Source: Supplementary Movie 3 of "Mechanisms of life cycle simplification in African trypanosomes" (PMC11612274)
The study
The authors compare genomes of trypanosomes that do or do not depend on tsetse flies, then swap gene variants into a developmentally competent Trypanosoma brucei line (EATRO 1125 AnTat1.1 J1339) by CRISPR-Cas9 and test the cells in culture.

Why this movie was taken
It is one of five motility movies on Tb927.11.3400 (FAZ41, a flagellum attachment zone protein). In this line FAZ41 was first replaced by the T. b. equiperdum type BoTat sequence, then the T. b. brucei sequence was put back (add-back). The other movies show the T. b. brucei sequence, and BoTat and OVI lines without or with add-back. Live cells in HMI-9 medium under a coverslip, 40x objective, one image every 0.25 s, 100 images per time-lapse (99 frames here). Images were background-subtracted and inverted. There is no fluorescent marker: TrackMate overlays show magenta circles on detected spots and coloured lines for tracks; the colour code is not stated. Full tracks appear drawn in both first and last frames, so follow the circles. No printed clock or scale bar.

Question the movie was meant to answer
How do cells of this add-back line move, and how far and along what kinds of path?

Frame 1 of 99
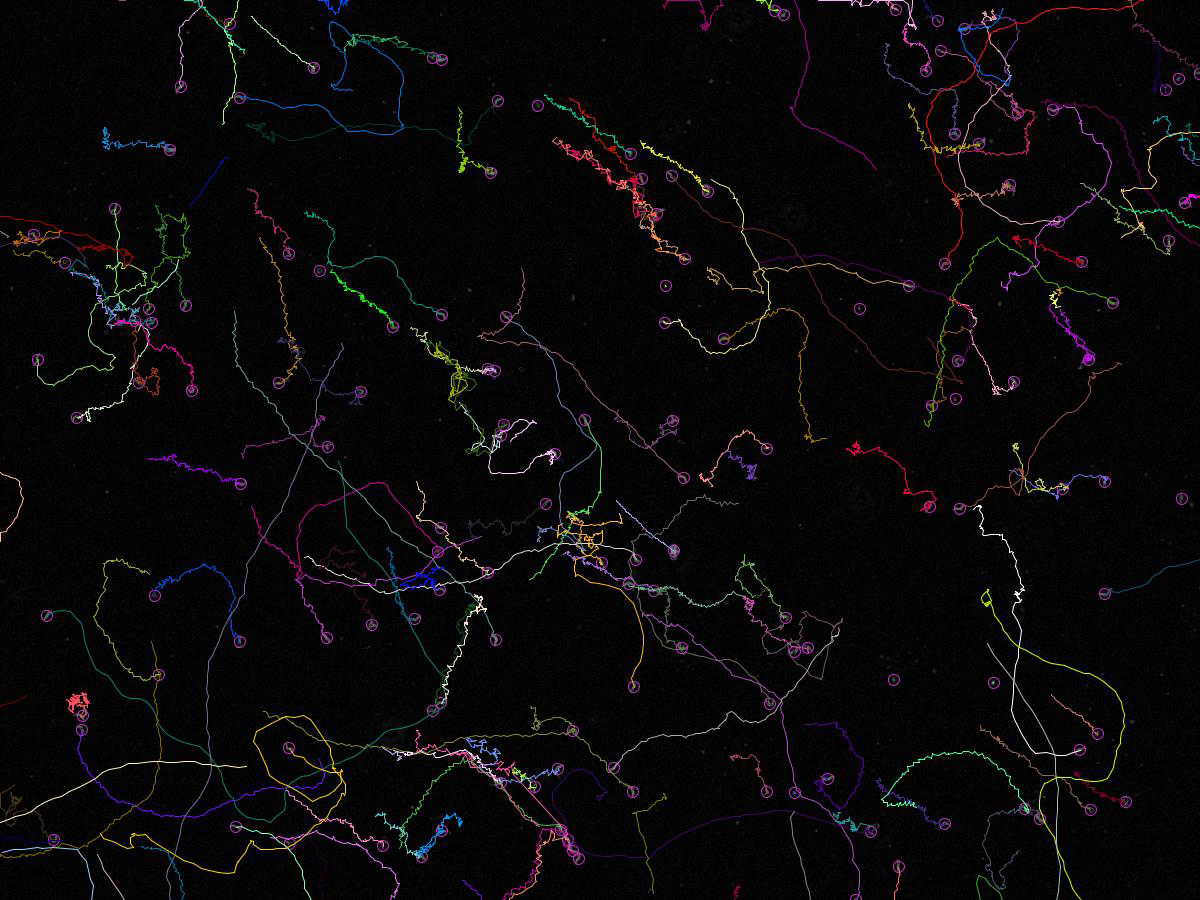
These are live trypanosomes, single cells each driven by one flagellum that leaves the flagellar pocket near the posterior end and runs forward along the body. The flagellum attachment zone, where FAZ41 resides, ties it to the cytoskeleton beneath, so each beat bends the whole cell. In T. brucei generally, waves travelling from flagellar tip to base pull the cell forward, tip first, while reversed or irregular beating makes it tumble and reorient. This line carried the T. b. equiperdum BoTat FAZ41 and then regained the T. b. brucei sequence; the movie probes how those cells travel, though judging rescue requires the companion lines.

The circled cells are scattered singly at their starting positions. The tracks already drawn forecast a mixed population: some cells will make long, smooth or curved runs, suggesting sustained propulsion, while others will follow jagged or compact paths, consistent with tumbling or repeated reorientation. Several cells have tracks that combine both, so these may be behaviours a cell switches between rather than fixed types. Many jagged paths lead from their circles in a similar direction, so fluid drift probably contributes to displacement. Flagellar beating and attachment themselves are not resolved here.

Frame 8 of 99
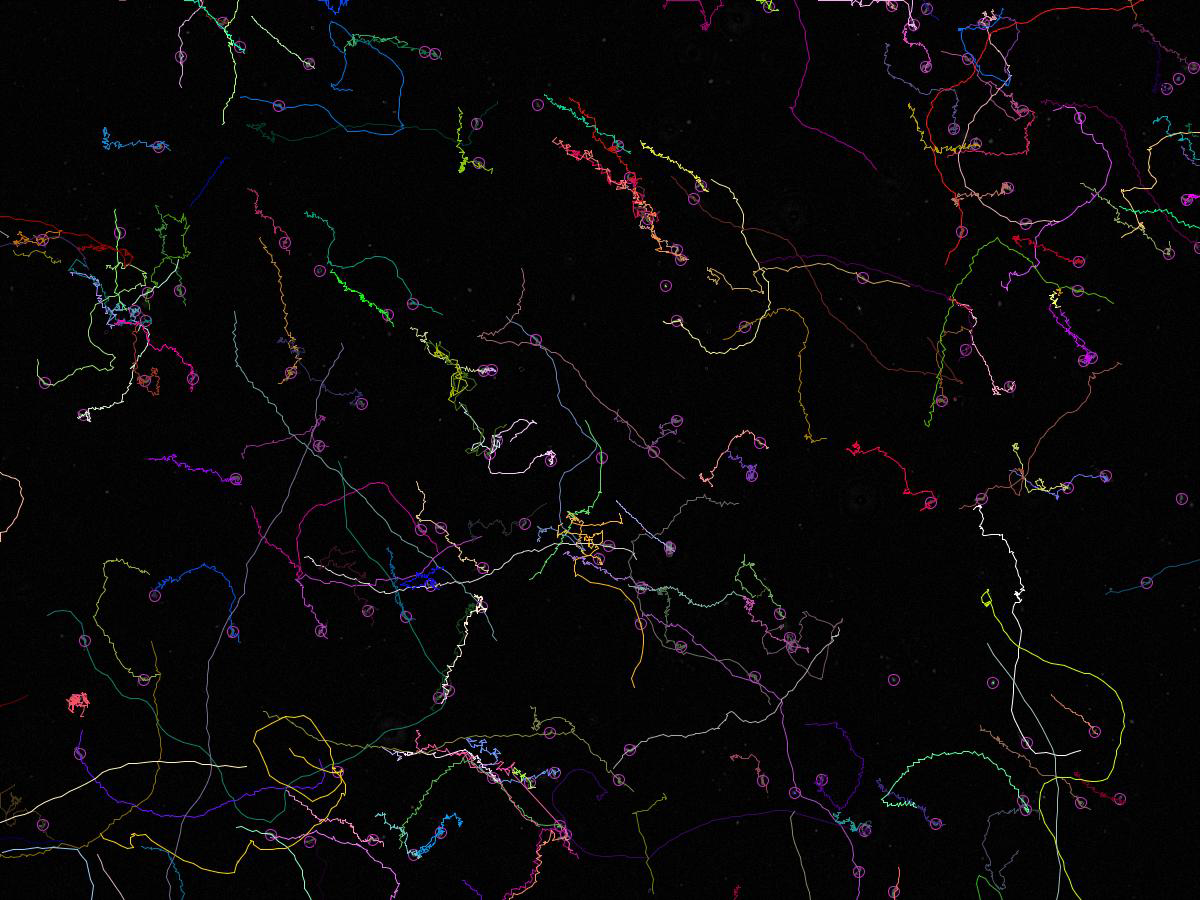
Over these roughly 1.75 seconds, the strongest swimmers make directed runs while other cells gain little ground. One cell below the central tangle runs steadily up its smooth track, and others cover similar distances along nearly straight or gently curved paths. These runners head in different directions, so their own flagella must supply the thrust, probably through sustained tip-to-base waves that keep the body pointed along one line.

Cells on jagged tracks advance only about a fifth as far, with small back-and-forth steps that fit tumbling or wriggling in place. Many of them shift slightly the same way, which supports the earlier suggestion of fluid drift. A few spots without visible tracks do not move at all, so the whole field is not sliding; these may be cells stuck to the glass, or debris, and so would not feel a current.

At least some cells of this add-back line therefore swim persistently, but the interval is too short to show switching between modes.

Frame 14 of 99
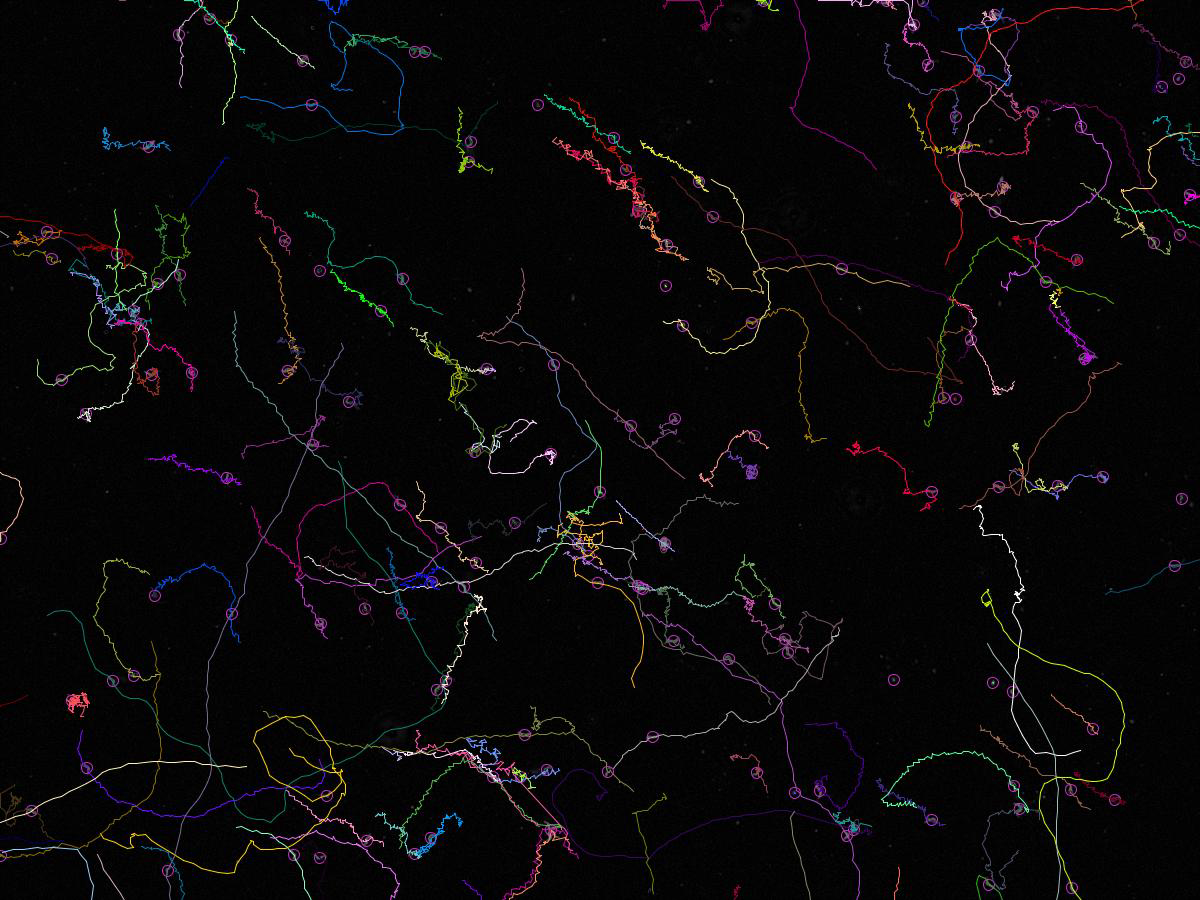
The runners keep their headings for another 1.5 seconds, so persistence here spans several seconds, long enough to include many flagellar beats (around 10 to 20 per second in other T. brucei work). The cell below the central tangle swims on up its smooth path and turns with it, reaching the edge of the compact section where its forward run should soon give way to reorientation. Elsewhere one cell advances around a broad arc, probably because its beat is asymmetric or the nearby glass steers it.

The jagged-track cells still gain little net ground. At four images per second their zigzags cannot be single beats; they probably mix real reorientation with shifts of the detected centre as the flexible body bends. Many again creep the same way, while a few spots stay fixed, so drift remains a likely contributor for the slow cells. It cannot explain the runners, which cross the field in several directions. No clear switch from run to tumble has yet occurred.

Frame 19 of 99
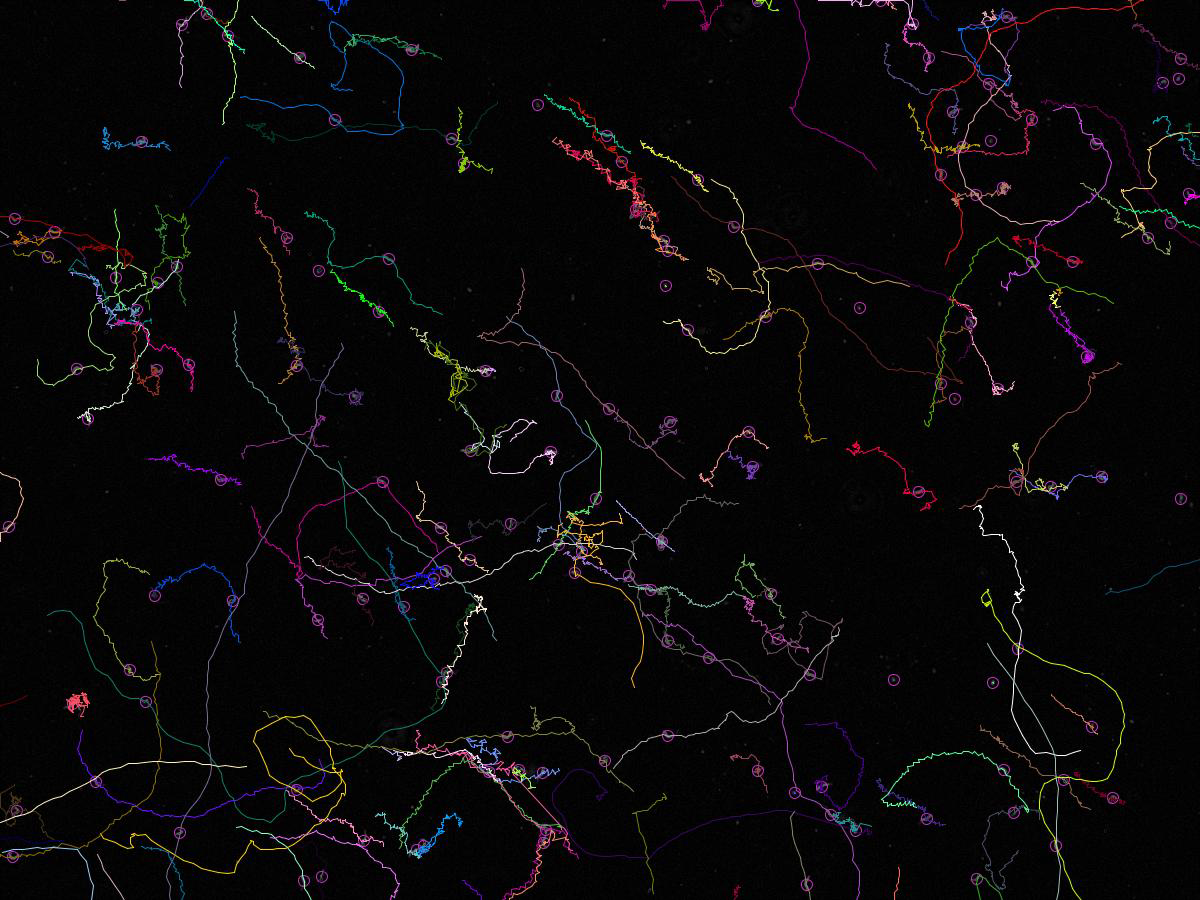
One cell now passes from running to near-arrest, the first clear sign in this movie that a single trypanosome changes mode. The swimmer below the central tangle covers even steps for about half a second, then drops to less than half its speed where its path bends into the compact part. Its flagellum has probably stopped sending regular tip-to-base waves, through a pause, beat reversal or irregular bending; contact with the glass or tilting out of the plane could also shorten its steps. Whether it reorients must come from later movement.

The tangle slows some cells but not all. A second swimmer, coming down onto its upper edge, falls to about a third of its earlier speed. A third crosses the middle of the tangle almost straight and keeps its pace, so the place itself does not stop a beating cell. In cell-free medium beat reversals are known to occur at random (PMC3499580), so these slowdowns may be spontaneous. The broad-arc cell continues its curve and other runners travel in opposing directions. Jagged-track cells again creep mainly one way, while several untracked spots stay put.

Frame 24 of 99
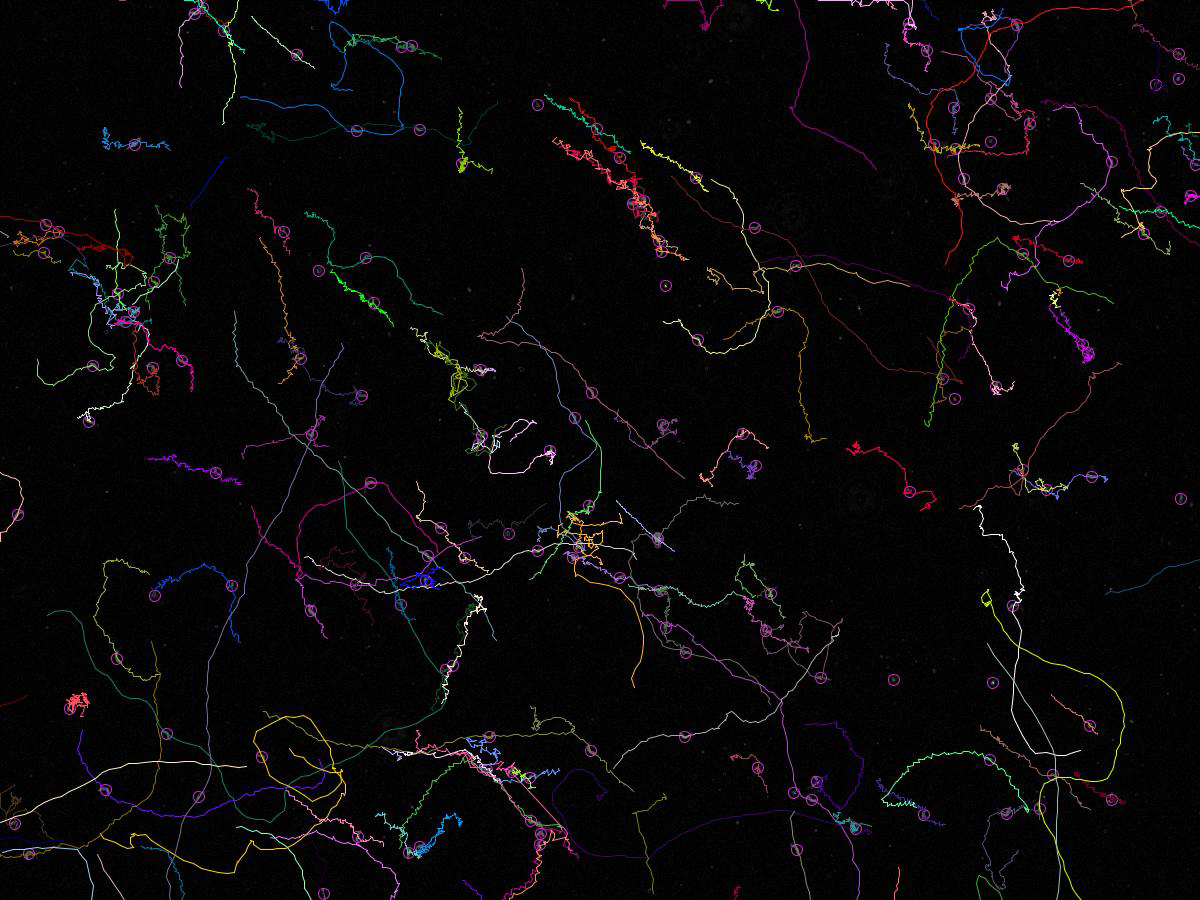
Curved propulsion is prominent in this interval. Near the lower left, one cell swims around the side of a looping track, taking similar-sized steps as its heading turns by roughly a right angle in 1.25 seconds. It turns without stopping, so tumbling is unlikely. A consistent bias in the beat, or the bent, twisted body swimming close to glass, would steer it while the flagellum keeps pulling. The broad-arc cell continues in the same manner, while a runner left of the loop covers almost as much ground on a nearly straight path.

The swimmer that stalled below the tangle moves again, now at roughly a right angle to its approach and at less than half its former speed. A stop followed by a new heading is what defines a tumble in other work (PMC3499580), so this cell probably reoriented rather than merely tilting. Just above the tangle, two neighbouring cells swim in opposite directions, which requires thrust from each cell's own flagellum.

Most jagged-track cells keep creeping one way. Two cells glide in that same direction in straight lines at a steady, similar rate, as unpropelled bodies would, so a weak current is now the best explanation for the common creep.

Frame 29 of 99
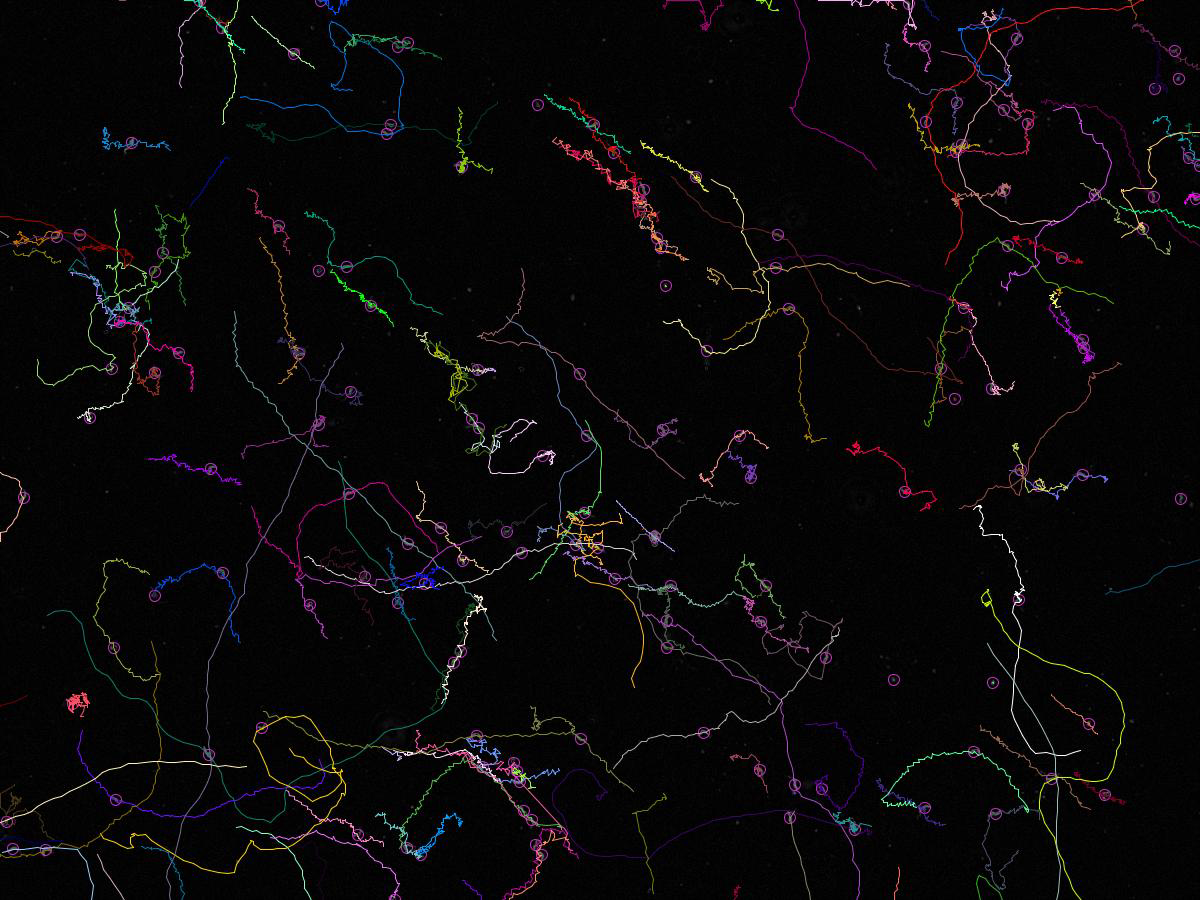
The fast cells are steered by their own flagella rather than by the medium, and this interval shows it most plainly. Near the top left, two trypanosomes on one shared stretch of path swim toward each other at nearly equal speed and end almost side by side. No local current could carry them both ways. Left of the loop, the straight runner and a second swimmer, which has come in from the left side of the field, also converge where their paths cross.

One of the fastest cells, far to the right, loses its run: over about a second its steps shrink from among the longest in the field to little more than the common creep. No circled neighbour is near, so crowding did not stop it; its regular tip-to-base beat has probably given way to irregular or reversed waves, or the cell has caught on the glass. The swimmer that reoriented at the tangle turns once more, back toward the side it came from.

The looping cell keeps turning the same way, but with uneven steps and a near-pause before the next bend. The broad-arc cell at upper right keeps curving smoothly. Slow cells shift slightly with the drift while fixed spots stay put.

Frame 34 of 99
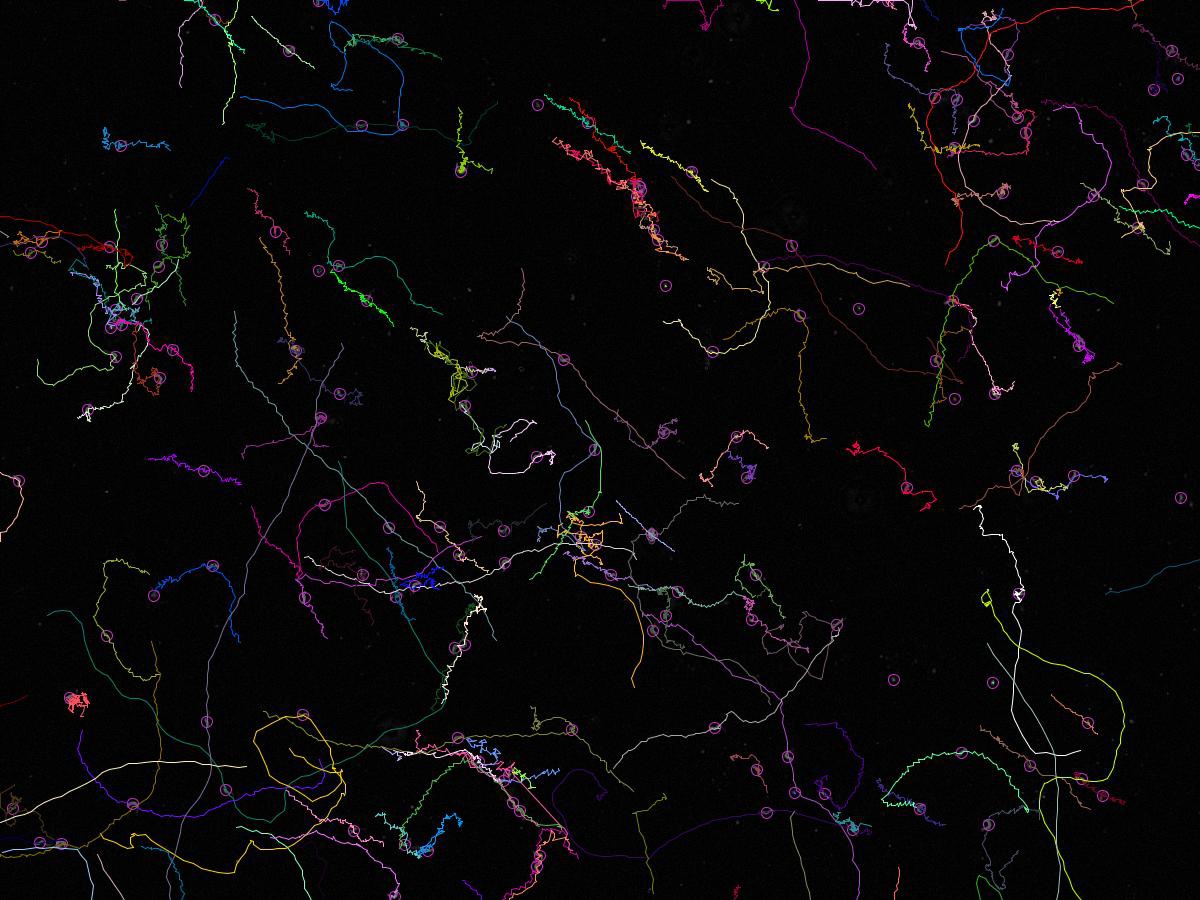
Encounters between swimmers do not stop them here, so propulsion survives close passes. The two top-left trypanosomes that ended side by side have moved apart again along their shared stretch. The smooth tracks favour passing over rebounding, though identities could have been exchanged when the circles overlapped. Left of the loop, the merged spot resolves into two cells, one continuing up the straight path and the other leaving down the crossing track. The single circle noted earlier was therefore a temporary overlap, not a lost swimmer or lasting adhesion. They may have crossed at different depths, but any contact was too weak to halt them.

The looping cell resumes its run around the bend after its near-pause, which fits a brief faltering of the beat better than a full tumble. Another cell above it follows a wide arc without stopping. Slow cells again creep mostly one way by small amounts while fixed spots hold position, as expected if a weak current carries unattached cells and each adds only a little wriggling of its own.

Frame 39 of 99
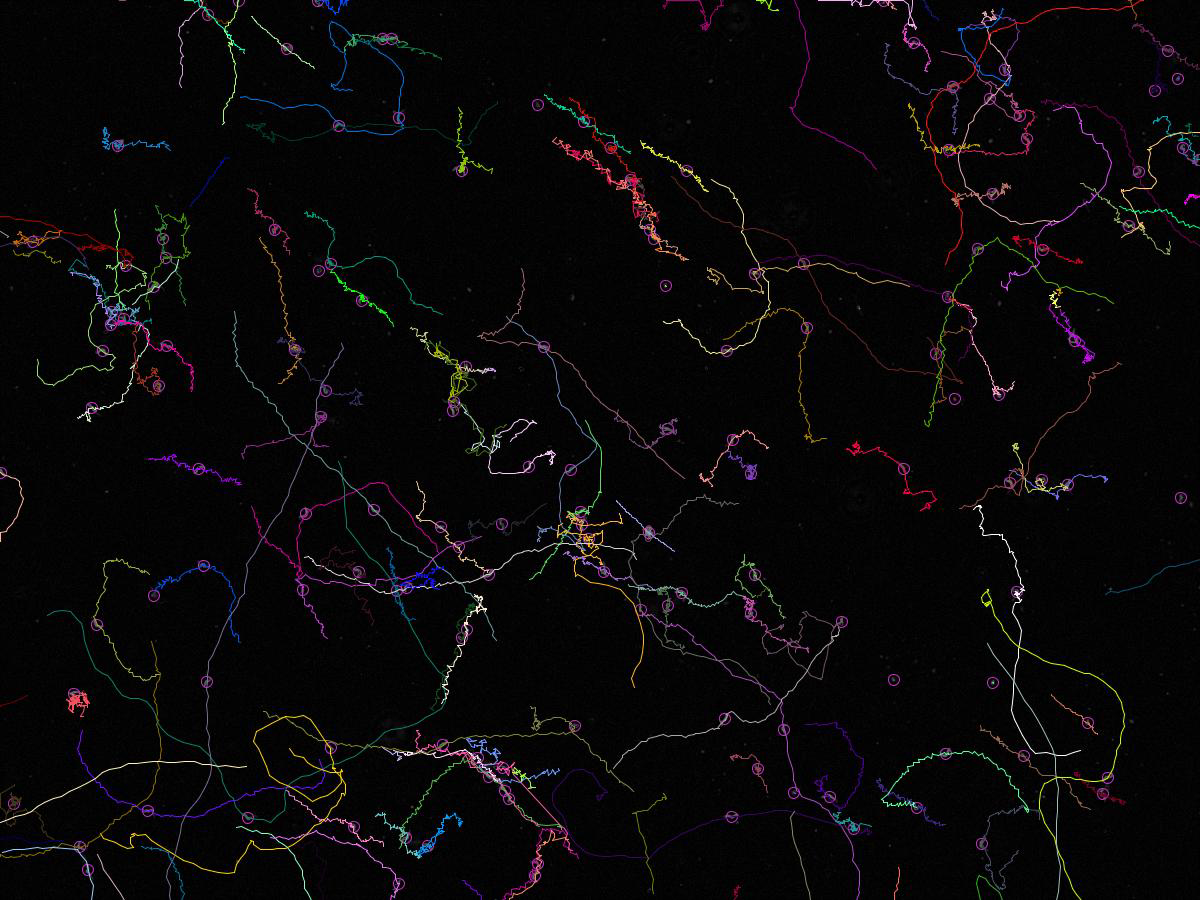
Runners keep their propulsion but now separate by how they handle turns. The straight runner left of the loop advances in fairly even steps, while the looping cell covers a similar distance as its heading swings from sideways to downward. It has turned the same way through several bends, which favours a lasting bias in its beat or body shape, or steering by nearby glass, over repeated random tumbles. At top left, the two cells that passed each other keep separating: one runs straight on, and the other slows as it rounds a corner. Slowing at a bend probably means its beat becomes less regular there, although tilting would also shorten its steps.

Most slow cells again creep the same way as before. The cell in the compact knot at far left instead jitters around one spot, and its full track shows no net drift. It is probably a live cell tethered to the glass, unlike the motionless spots.

